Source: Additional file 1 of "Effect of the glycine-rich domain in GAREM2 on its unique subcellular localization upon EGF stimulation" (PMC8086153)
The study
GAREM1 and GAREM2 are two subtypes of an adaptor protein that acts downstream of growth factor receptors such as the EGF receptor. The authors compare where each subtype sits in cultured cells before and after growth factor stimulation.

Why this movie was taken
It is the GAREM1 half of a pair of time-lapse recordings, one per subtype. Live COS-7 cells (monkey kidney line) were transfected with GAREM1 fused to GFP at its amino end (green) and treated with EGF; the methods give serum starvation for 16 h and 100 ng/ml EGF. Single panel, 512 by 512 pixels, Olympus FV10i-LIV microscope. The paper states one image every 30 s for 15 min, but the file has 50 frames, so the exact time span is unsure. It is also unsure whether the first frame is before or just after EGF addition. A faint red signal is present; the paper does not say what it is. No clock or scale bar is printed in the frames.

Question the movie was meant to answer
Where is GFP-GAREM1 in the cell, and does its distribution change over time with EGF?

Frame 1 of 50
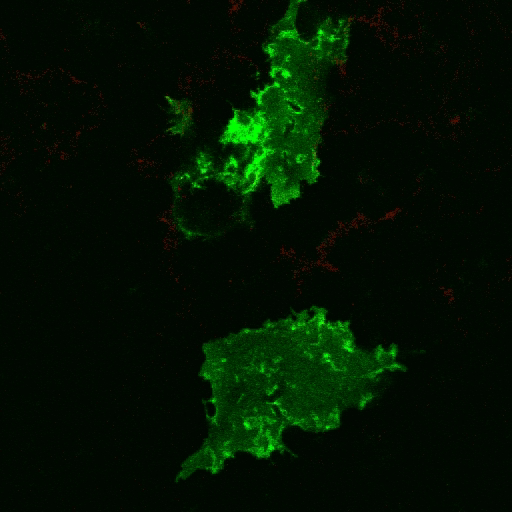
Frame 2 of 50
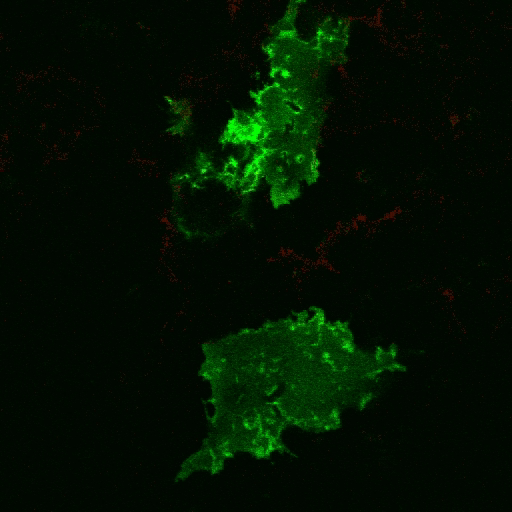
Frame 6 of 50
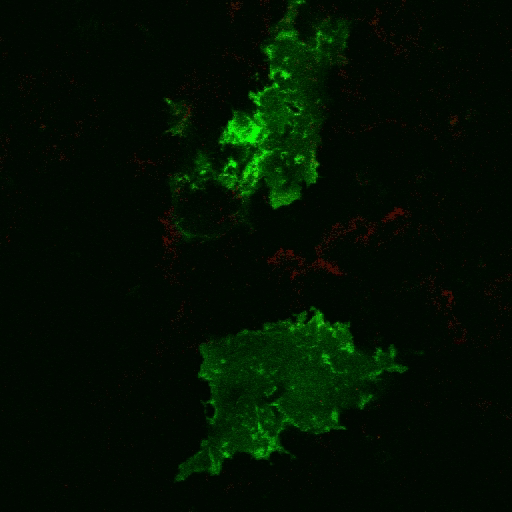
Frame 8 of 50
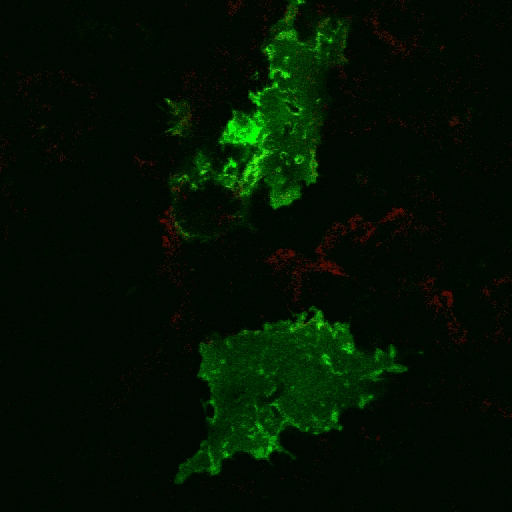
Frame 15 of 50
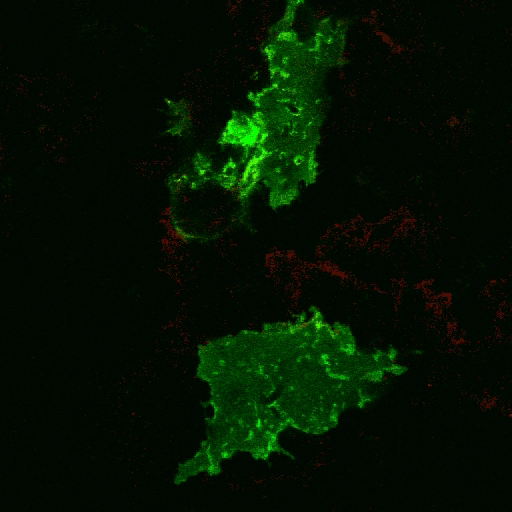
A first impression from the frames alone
Second-signal puncta stop almost abruptly at the edge of the strongly expressing cell. Frames: from about frame 26 puncta multiply in the neighbours and crowd against the upper right margin of the well-spread cell by frames 40-50, but few appear over its body. Early borders and bands are also strong in neighbours and nearly absent inside this cell. An orange overlap line on its upper margin around frames 12-37 shows that the merged display can show both signals together, which weakens a simple masking explanation, although faint signal could still be lost under bright GFP. Inference: if the second signal is labelled EGF, high GAREM1 may lower surface receptor, ligand binding or uptake. The sparseness exists before puncta form, so it would point to binding or ligand access rather than to endosome traffic alone. Another option is that this cell simply has few receptors or lies at another height.

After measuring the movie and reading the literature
One GAREM1 cell gathers few late red spots
In one bright green cell, late red spots are about three times scarcer than in its surroundings, more than video compression alone seems to explain, but early red signal there is not reduced and nothing shows that GAREM1 is the cause.

What cannot be tested comes first: there are no GFP-only cells, raw channels or z-stacks, and the claim rests on one cell in one movie. The cause is therefore untested.

Cells bright with GFP-GAREM1 sit among dark neighbours. A red signal outlines neighbour borders, then becomes puncta. The paper does not name it; this sequence, and a red field at the start of the GAREM2 movie, suggest fluorescent EGF, which is inference.

The late part of the observation holds. In the cell body below row 344 no puncta are detected in 11 of 12 frames from 39 to 50, where the surroundings predict 23-44 per frame. Mean red is 0.3-0.4 there and about 1.2-1.3 in the ring.

The video format complicates this. Each frame is three strips, each rebuilt from about 256 block patterns, and one break crosses this cell. Injected puncta are often lost on green. Yet over those 12 frames, puncta injected at the surrounding density left none visible in only 6 of 36 runs with one quantiser and 0 of 36 with another. Compression exaggerates the gap but probably does not create it. A real density of about one third or less fits better, although the authors' encoder is unknown and the frames are not independent.

The early part does not hold. At frames 8-20 mean red over the body equals or exceeds the ring (1.05 against 0.80 at frame 16). The argument that sparseness precedes puncta, and so points to binding or ligand access, is therefore not supported. Nor does the orange margin help: it lies in another strip, where compression inflates red on green. A uniform true level of 1.15 was displayed as about 5.9 there. For the same reason, near-equal densities in the cell's top margin and upper GFP cell cannot prove equal uptake.

Evidence against a general effect: in the GAREM2 movie only one of three strips shows a clear late deficit, and late red over the GAREM1 cell is similar to that of dark areas farther away. Variation between cells or focal height is the likeliest cause; slower accumulation caused by GAREM1 remains possible.

The paper does not report this. Fig 3d shows one GFP-GAREM2 cell with fainter EGFR puncta than neighbours, uncommented. The effect type is known: GFP-p130Cas lowers Texas Red-EGF uptake in COS-7 against neighbours and GFP controls (PMC3097230). Only the protein and the early-late contrast would be new.

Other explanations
1. Compression alone, with equal density in the cell: about 25%. For: erratic loss on green. Against: zero in only 6 of 36 and 0 of 36 simulated runs vs 11 of 12 real frames.
2. Cell-to-cell variation in receptor number, or optical height: about 45%. For: GFP-negative cells differ widely; no nuclear shadow in this cell suggests a plane near a membrane (inference). Against: early red equal to the ring argues against very few receptors. No z-stack.
3. GAREM1 slows uptake or late accumulation: about 15%. For: early signal present, late puncta scarce. Against: red is not retained on the body surface; one cell; no GFP control; upper GFP cell shows no clear deficit, though that strip is unreliable.
4. GAREM1 lowers binding or surface receptor from the start (the first reader's preferred direction): about 5%. Against: body equals or exceeds ring at frames 8-20. For: no distinct early bands seen inside the body.
5. GFP bleed-through: a floor at most; wrong time course.
6. Margin puncta belonging to overlapping neighbours: plausible for the outer blocks; not separable.
Percentages cover the main cause; the remainder, about 10%, is unknown.

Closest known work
Nearest opened: PMC3097230 (passages). COS-7 cells overexpressing GFP-p130Cas took up less Texas Red-EGF than untransfected neighbours and than GFP-vector cells (~40 transfected, ~50 neighbours). Same: cell line, GFP-tagged scaffold, neighbour comparison. Differs: protein, quantified, has the GFP control. What would be left as new: GAREM1 as the protein, early binding kept and late puncta scarce, in one uncontrolled cell.
PMC8086153 (source, opened): Fig 3d, GAREM2 only, uncommented.
Not opened, abstracts only: PMC11639775 (SPRY2 said to inhibit EGFR endocytosis), PMC3801443 (Lamellipodin raises EGFR uptake), PMC6852768 (GAREM2 knockout behaviour). No retrieved abstract reports GAREM1 changing EGF uptake (searches 15-17, 20, 26, 29).

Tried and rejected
My first verdict, that compression is the main cause: withdrawn after checks. The 12-frame injection test left visible puncta in 30 of 36 and 36 of 36 runs, and the step test showed the row-344 step is red inflated above the line rather than lost below it.
Equal densities above the line and in the upper GFP cell as proof of equal uptake: rejected, same inflation.
Raw R channel within green: rejected, luma noise clipped at zero makes false red; replaced by R minus B at the brightest pixel of each chroma block.
Simple additive masking: red and green are separate channels; the loss is through the codebook.
The orange line as evidence against masking of the body: rejected, it lies in a different strip.
Duplicate frames: none, differences 2.2-2.9.

